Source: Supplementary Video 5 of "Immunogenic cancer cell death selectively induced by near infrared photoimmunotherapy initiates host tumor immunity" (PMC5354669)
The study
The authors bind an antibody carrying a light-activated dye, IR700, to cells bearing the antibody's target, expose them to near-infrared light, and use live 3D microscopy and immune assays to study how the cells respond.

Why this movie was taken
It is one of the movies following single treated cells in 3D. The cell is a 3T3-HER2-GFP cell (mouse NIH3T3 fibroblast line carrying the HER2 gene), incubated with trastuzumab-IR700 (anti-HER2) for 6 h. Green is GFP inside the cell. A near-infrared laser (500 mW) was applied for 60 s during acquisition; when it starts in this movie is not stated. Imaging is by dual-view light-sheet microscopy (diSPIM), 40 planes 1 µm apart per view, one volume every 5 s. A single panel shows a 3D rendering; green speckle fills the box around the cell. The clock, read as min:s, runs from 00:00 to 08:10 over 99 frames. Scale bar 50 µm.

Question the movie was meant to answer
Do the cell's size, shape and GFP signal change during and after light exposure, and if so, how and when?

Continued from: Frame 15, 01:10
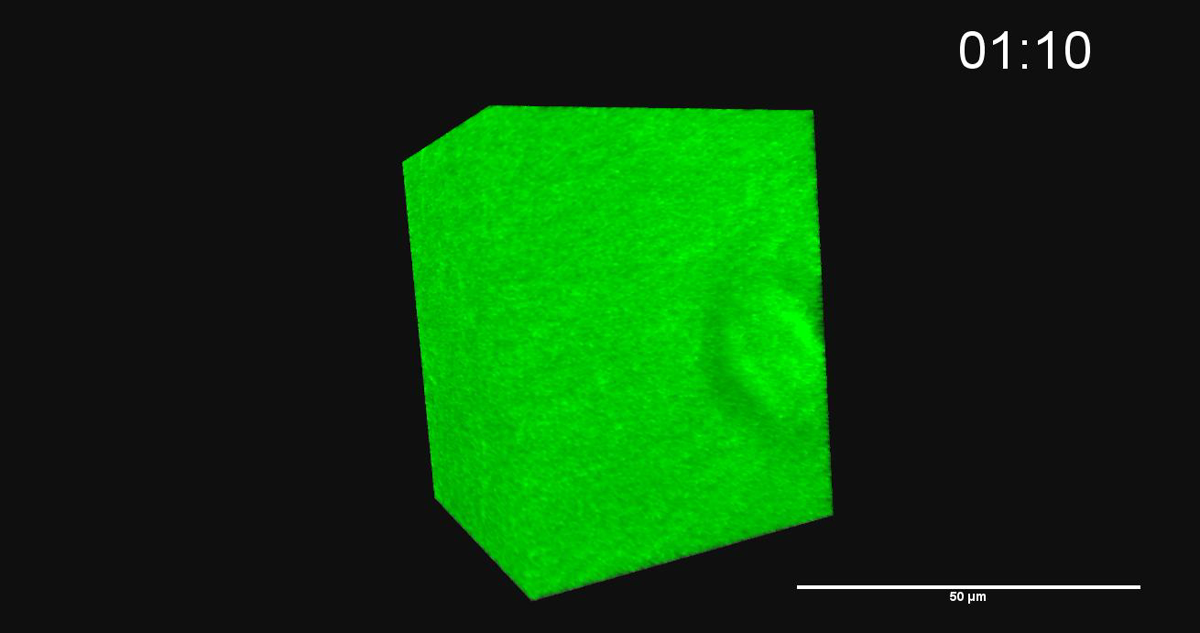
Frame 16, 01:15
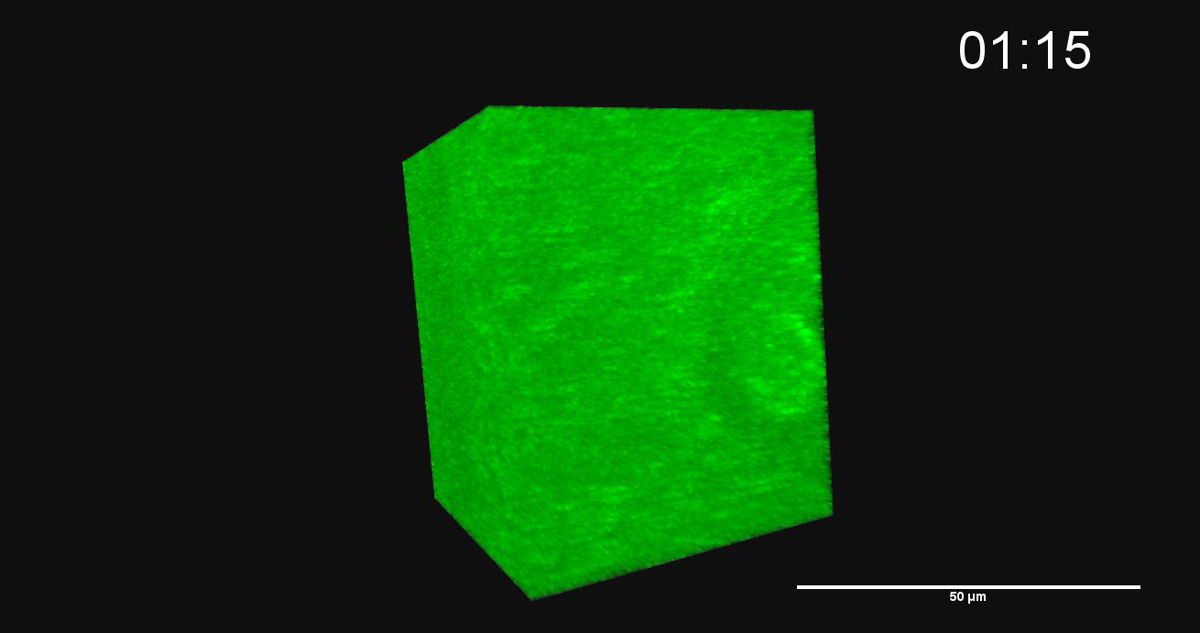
The cell remains hidden about 55-60 s into the probable light exposure, near the end of the planned 60 s. Only a mottled remnant of the pattern away from it is left, and the streaks return across the medium while the glow dims broadly.

This broad dimming has no centre at the cell, so it does not look like GFP being released and diluted; uneven laser light fits better. The mottling is not safe evidence of blebs or GFP clumping.

The glow has not yet cleared, so the laser is probably still on, and swelling and leakage during the exposure remain untested.

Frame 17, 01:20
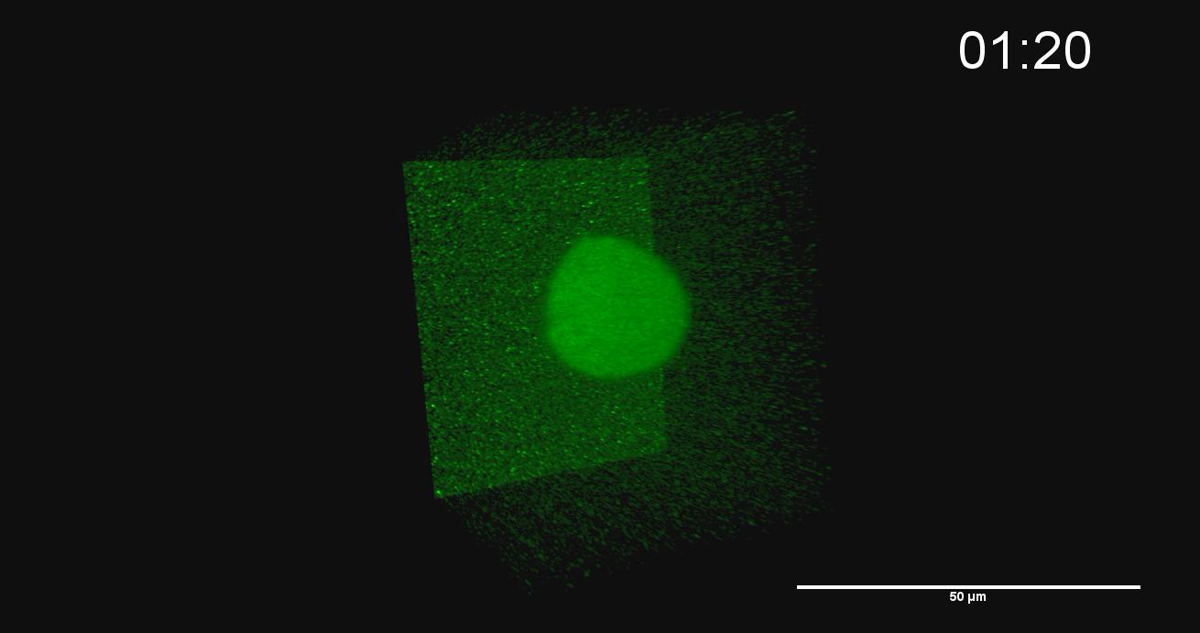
The cell has come through the probable light exposure whole but already swollen. GFP still fills it almost evenly to a smooth edge, so its membrane has not ruptured. The glow clears within one 5 s volume, about 60 s after it began, strongly supporting stray near-infrared light as its source. Escaped GFP would not vanish so abruptly from the whole medium.

The cell is now about 21-21.5 µm across against just under 20 µm before the light, when repeated measurements agreed within about 0.1 µm. That is roughly 25-30% more volume if it is still near-spherical, and it must have been gained while the glow hid the cell. The likeliest cause is IR700 damage letting in ions, and then water, through openings too small for GFP. The sharp corner seen before the light has become blunter, as expected if the cell is inflating.

No bleb or GFP plume is visible, so the first response seen is whole-cell swelling with the membrane still holding protein.

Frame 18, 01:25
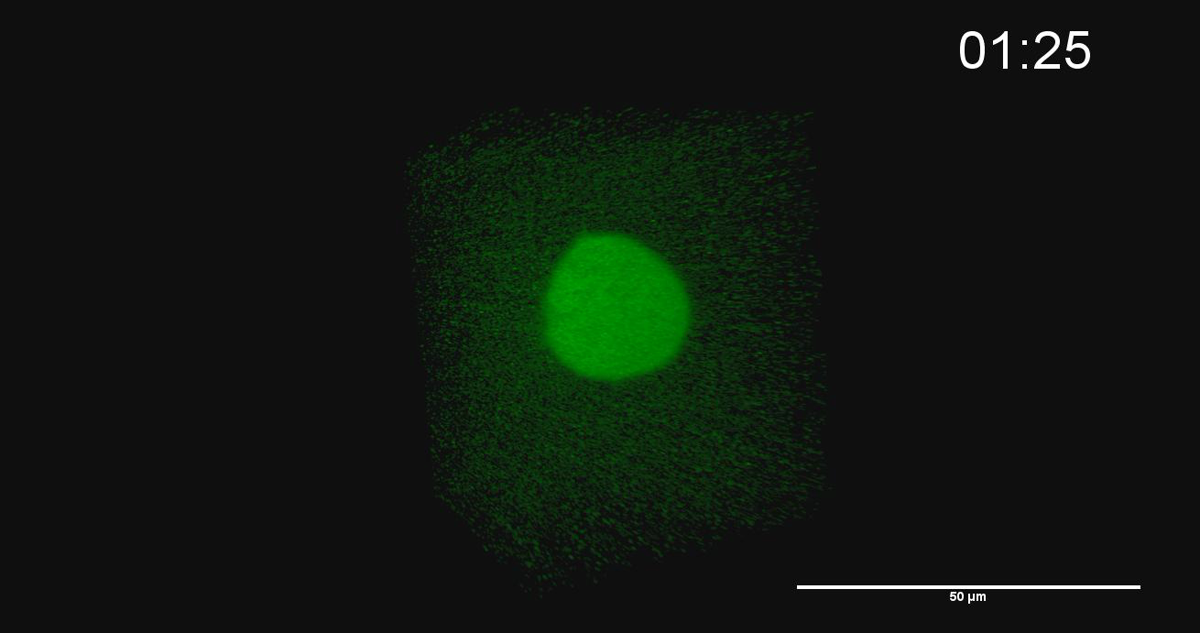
The cell keeps its membrane sealed to GFP but is clearly swollen in the first seconds after the probable end of light exposure. It now measures about 21.5 µm across, close to 10% wider than before the light, so its volume is up by roughly 30%. The bright sheet left at one face of the box at 01:20 is gone. It was probably the last stray laser light, so IR700 excitation has most likely stopped and this view of the cell is clean.

GFP fills the cell evenly, with no plume outside and no bleb, but it is about a tenth dimmer than before the light. Swelling with dimming is what water entry would produce, by diluting GFP that stays inside, though some bleaching or a small protein leak could add to it. The corner persists only as a blunt shoulder.

Swelling ahead of any bleb suggests that the ion leak is spread over much of the membrane while the actin cortex still holds the outline round.

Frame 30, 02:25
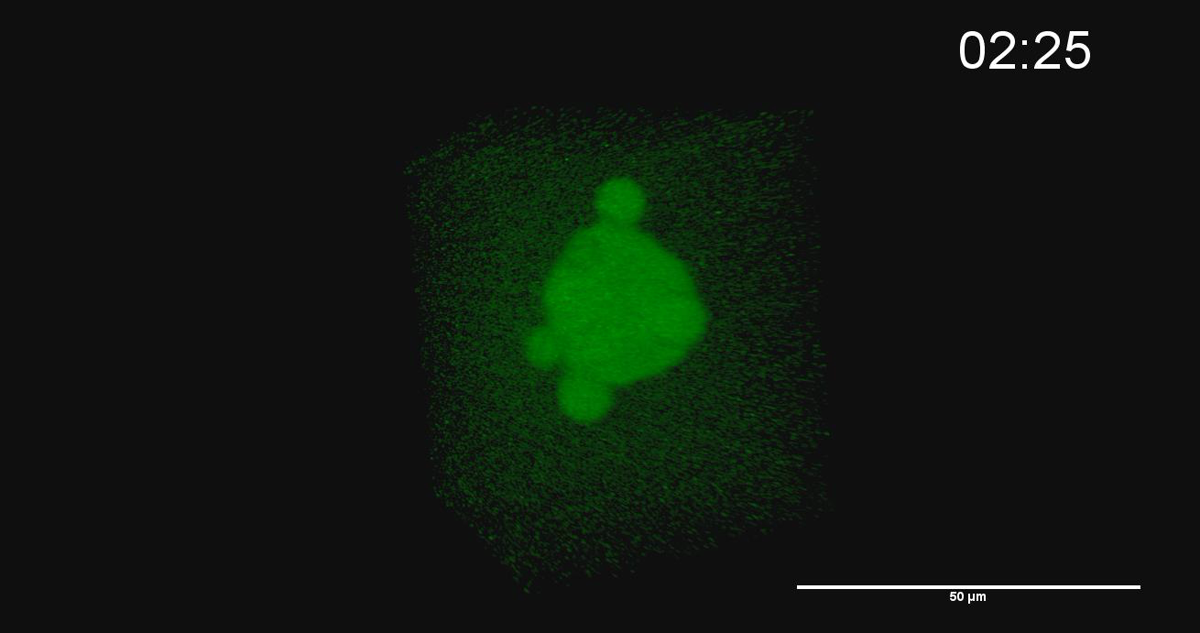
The cell goes on swelling and then starts to bleb, about 20-25 s after the probable end of light exposure. Between 01:25 and 01:40 the whole body widens smoothly, from about 21.5 to 22.5 µm. The first bleb then appears at 01:40 low on one flank, and two more by 01:55, one near the original corner. All three keep enlarging without retracting, the largest reaching about 7-8 µm. The body reaches 23-24 µm, so body and blebs together gain very roughly 40% in volume after 01:25.

IR700 damage has probably let ions, and then water, into the cell, raising internal pressure until membrane peels from the actin cortex at weak spots. Actomyosin contraction could also drive blebs, but alone would not enlarge the whole cell. In other cells bleb expansion stops within about 10-30 s and a rebuilt cortex retracts the bleb over 1-2 min (PMC4632591); these have already grown for longer.

GFP fills the blebs and forms no plume outside, so they are continuous with the cytoplasm and large leaks remain unlikely. The body dims by about an eighth, in the direction dilution predicts, though slow leakage or bleaching could contribute. A brighter dome on the opposite flank, first seen about 01:55 and bulging by 02:25, is probably a fourth bleb.

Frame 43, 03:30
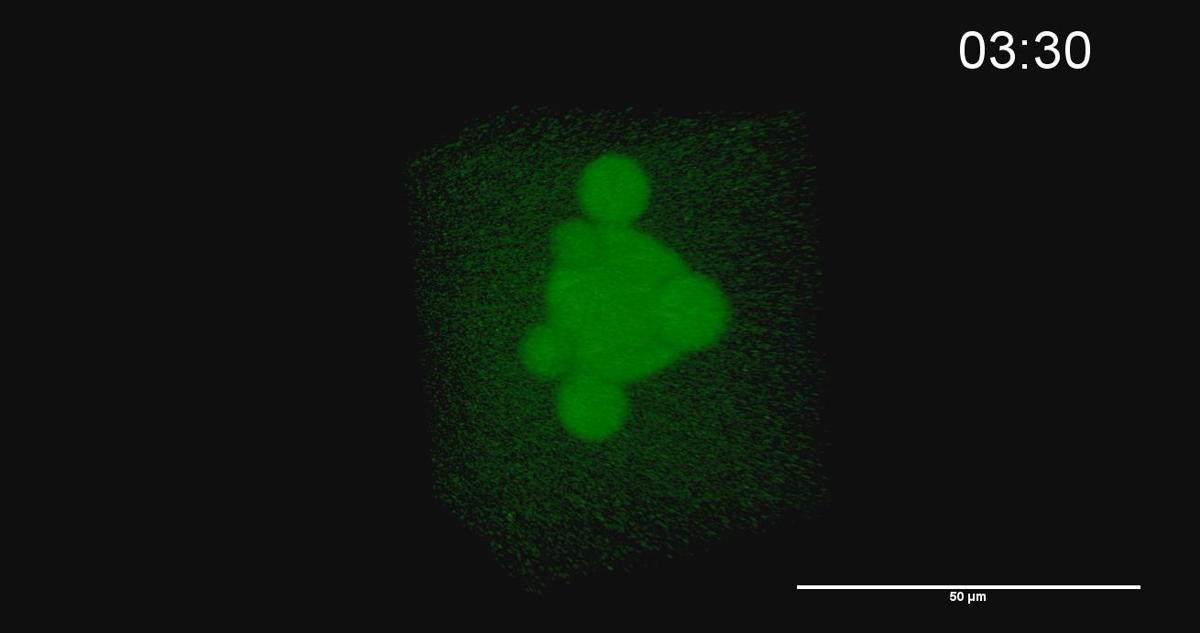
The cell keeps taking on volume, now mostly into its blebs. The point on the flank opposite the first bleb was indeed a bleb starting: it expands fastest before 03:00, then more slowly, to about 11 µm. A fifth emerges by about 03:00 near the base of the bleb beside the original corner. The two largest earlier blebs widen from 7-8 to about 10 µm, while the smallest nearly stalls. The body stays about 23 µm tall, so the added bleb volume, very roughly 15-20% of the total, reflects continued water entry unless the body has thinned in depth.

No bleb has retracted more than 90 s after the first appeared. Their smooth, round growth fits membrane peeled from the cortex and inflated by osmotic pressure, probably without an effective contractile actin cortex rebuilding beneath it.

GFP fills every bleb and forms no plume, arguing against a large tear. Further dimming fits dilution, but bleaching or slow leakage remains possible.

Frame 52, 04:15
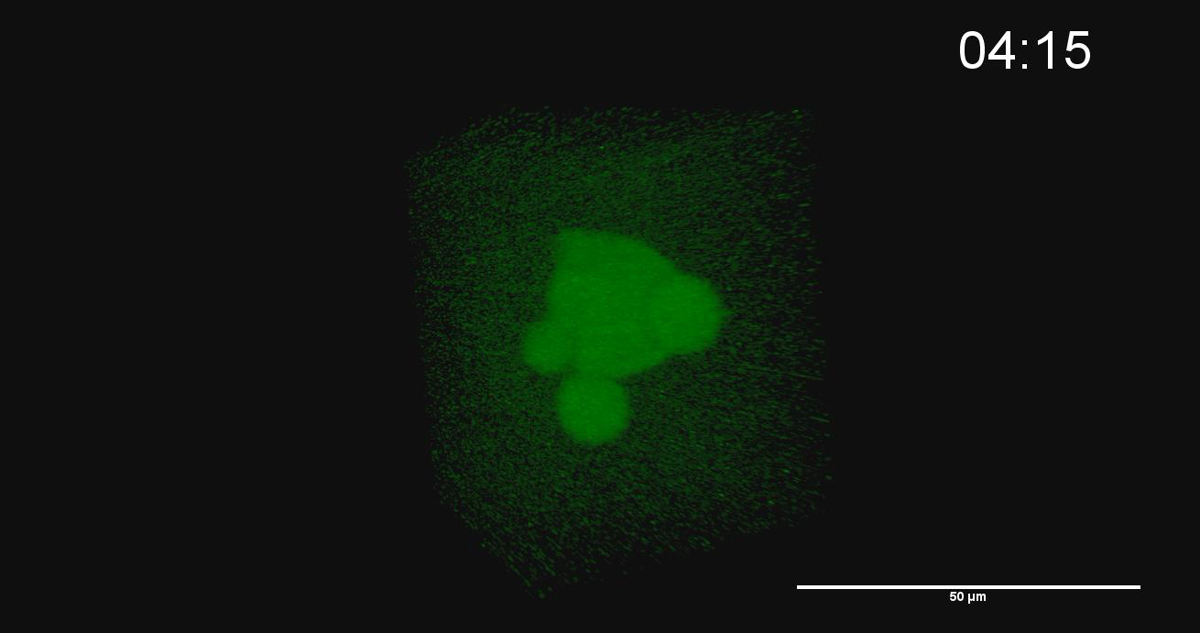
One bleb bursts about 2 min 40 s after the light probably ended, and the cell body partly empties with it. The bleb beside the original corner reaches about 11 µm, then at 04:00 a faint GFP plume appears outside its base, next to the body. By 04:10 the bleb is dimmer, about 7 µm across and separated from the body by a gap; by 04:15 it is gone, leaving a weak diffuse haze that thins over the next volumes. Cortical retraction would not release GFP, so the stretched, IR700-damaged membrane probably tore near the neck. In related work, rupture of 3T3/Her cells came on average about 155 s after a 48 s exposure and about 50 s after a 64 s one (PMC5732807).

The body shrinks sharply over these 15 s, by about 10% in width and very roughly a fifth or more in volume, while its GFP dims by only a few percent. Loss of volume without much change in GFP concentration suggests that whole cytoplasm was driven out through the tear by the internal pressure, not water alone. The outflow then slows, so the tear had probably closed or the pressure was spent.

The small fifth bleb flattens into the corner, and the bleb on the flank opposite the first-formed one begins to shrink and dim. The other two persist.

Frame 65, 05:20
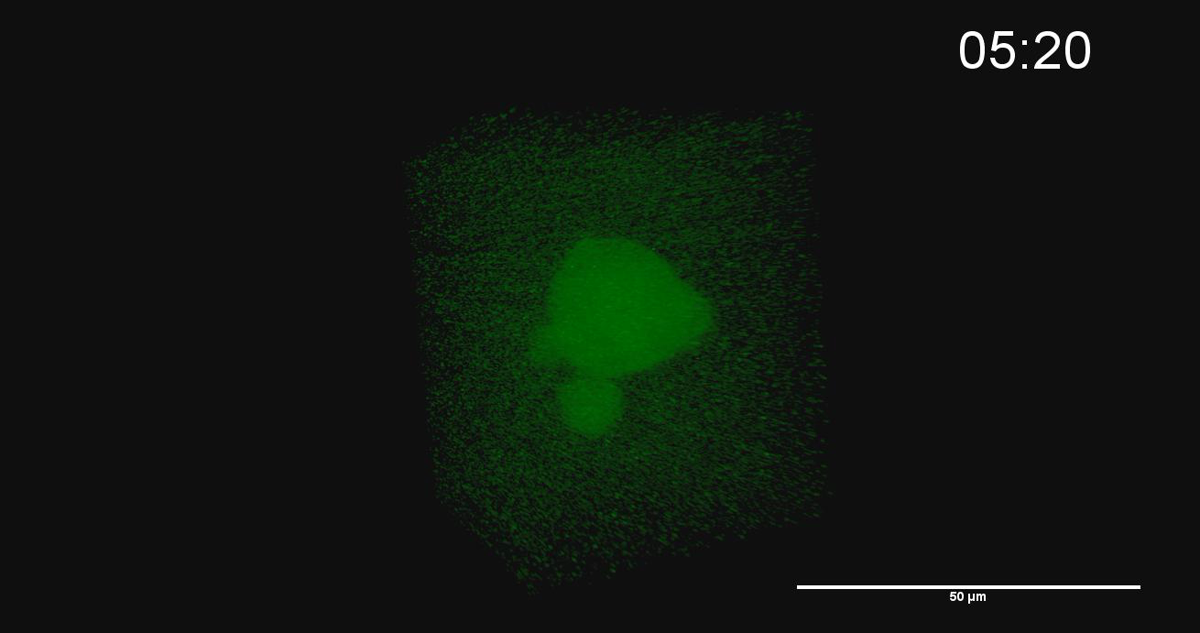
The cell has moved from swelling to slow leakage, about 3-4 min after the light probably ended. All three remaining blebs lose GFP signal and size gradually. The round bleb beneath the body shrinks from about 10.5 to 9 µm, the smallest nearly fades into the background, and the one on the opposite flank becomes a blunt cone, its border with the body fading from about 04:25 onward. The body shortens slightly, from about 22 to 20.5 µm, and its original corner rounds off.

Further water entry would dilute GFP but enlarge the cell, so dimming with shrinkage points to loss of both protein and fluid, probably through pores in IR700-damaged membrane now wide enough for GFP. Bleaching may add to the dimming, and fading edges may exaggerate shrinkage. Cortical retraction should return fluid and GFP to the body, which neither grows nor brightens.

No plume appears; a slow leak could disperse unseen. The tiny point noted at 04:15 does not persist. Any membrane resealing suggested then was probably incomplete.

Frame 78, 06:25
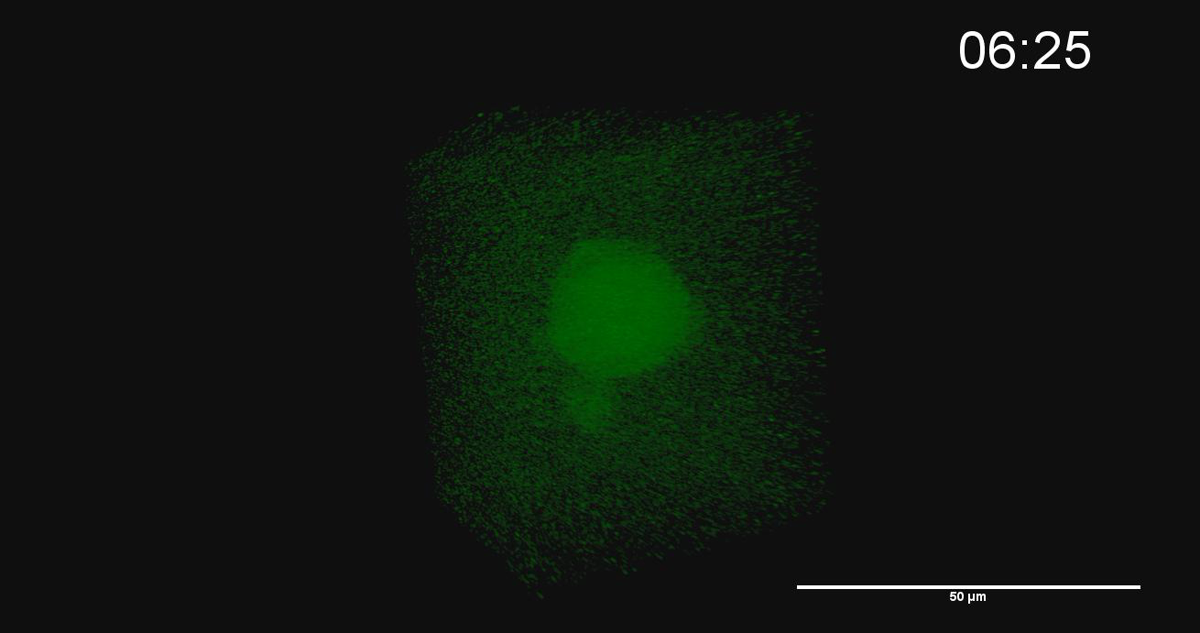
The blebs keep leaking while the cell body loses GFP much more slowly, about 4-5 min after the light probably ended. The bleb beneath the body shrinks from about 9 to 6-7 µm and loses roughly a third of its signal at a fairly steady pace, though it is still distinct at 06:25. The smallest bleb is lost by about 06:05, and the cone on the opposite flank dwindles to a faint fringe. The body stays about 20 µm tall and its centre dims by less than a tenth, so the whole-cell shrinkage suggested at 05:20 has nearly stopped.

Bleaching should dim body and blebs in proportion, so it cannot easily explain this difference, though thin structures do sink into background sooner. Bleb membrane, stretched and damaged by IR700, is probably more permeable, and small blebs have more surface per volume to leak through. Free GFP from the body would refill an openly connected bleb within seconds, so the necks are probably narrow or closed. Fluid drawn back by cortical retraction should enlarge the body, which it does not. No plume appears.

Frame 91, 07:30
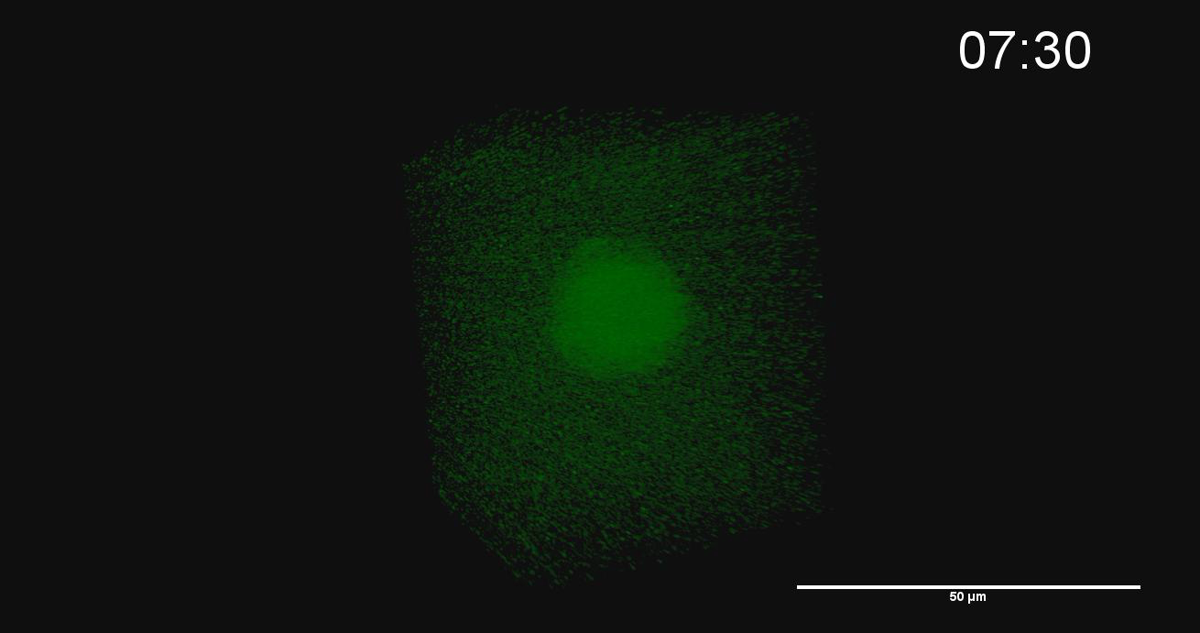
The cell's last round bleb empties of GFP about 5-6 min after the light probably ended. The bleb beneath the body first goes on fading slowly, then loses its remaining signal in about 10 s, between 06:45 and 06:55. Slow seepage alone would not speed up like this, so its membrane probably gave way at last, although so little GFP was left that no plume could be seen. Retraction would shrink it toward the body, which is not seen. A GFP-free ghost of the bleb may survive unseen, and the shrinkage reported earlier may partly have been fading edges.

The fringe on the opposite flank disappears by about 07:10, and the old corner dims to a pale cap by 07:30, so GFP loss now reaches the body's margin. The body stays about 20 µm tall but narrows from about 22 to 21 µm, mostly through losing that fringe, and its edge softens.

The body's centre stays nearly as bright and does not drop when the bleb is lost, so the two were probably no longer openly connected. Its membrane probably has few or narrow pores, though bound or nuclear GFP could also be retained. No new bleb appears, which suggests swelling pressure is largely spent.

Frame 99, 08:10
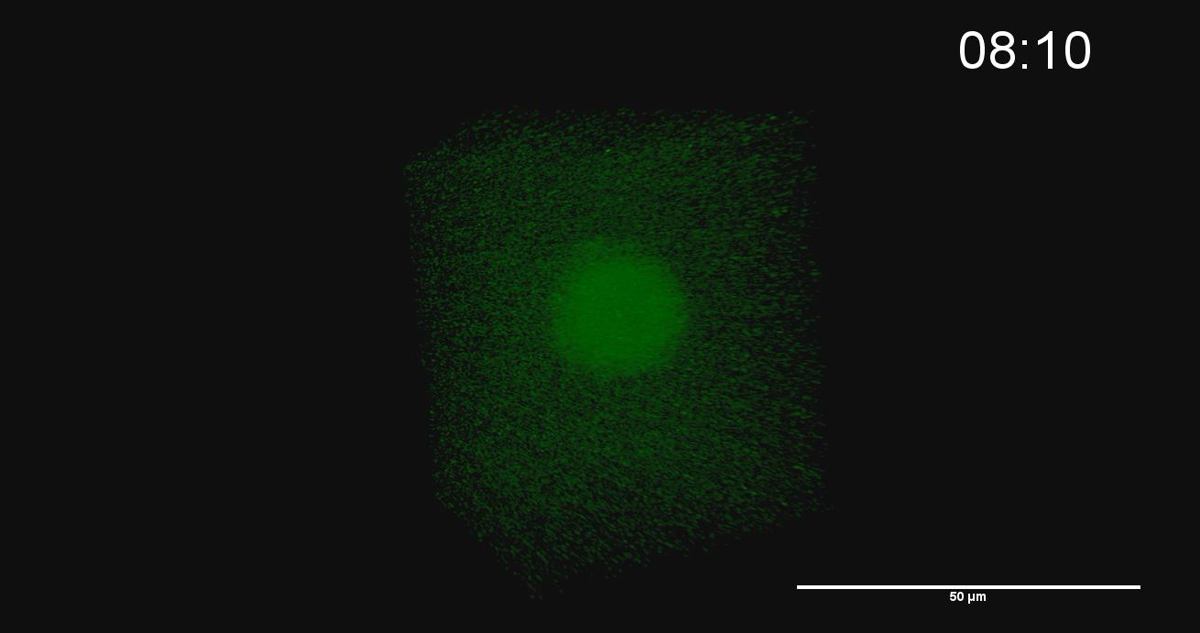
The cell changes little in this last interval, about 6-7 min after the light probably ended. Its body holds at about 20 µm, with a centre almost as bright as at 07:30, while the pale cap at the old corner fades further into the background and the outline becomes rounder. The narrowing of at most 1 µm is within the uncertainty of so soft an edge. With no new bleb or plume, net water entry has probably stalled, as expected if ion and solute gradients have run down through the leaky membrane.

The return to baseline size should not be read as recovery. The cell swelled, blebbed, lost one bleb to probable rupture and the others to leakage, and its centre now shows only about half the GFP signal it had before the light. An untreated cell kept in the dark and imaged in the same study does not dim over a similar time, so bleaching by the imaging light is probably a minor part of this loss, although exact imaging settings may differ. The remaining GFP rules out a wide-open membrane only if that GFP is freely diffusible; bound or nuclear protein could stay behind in a dead cell. Viability is therefore unresolved.

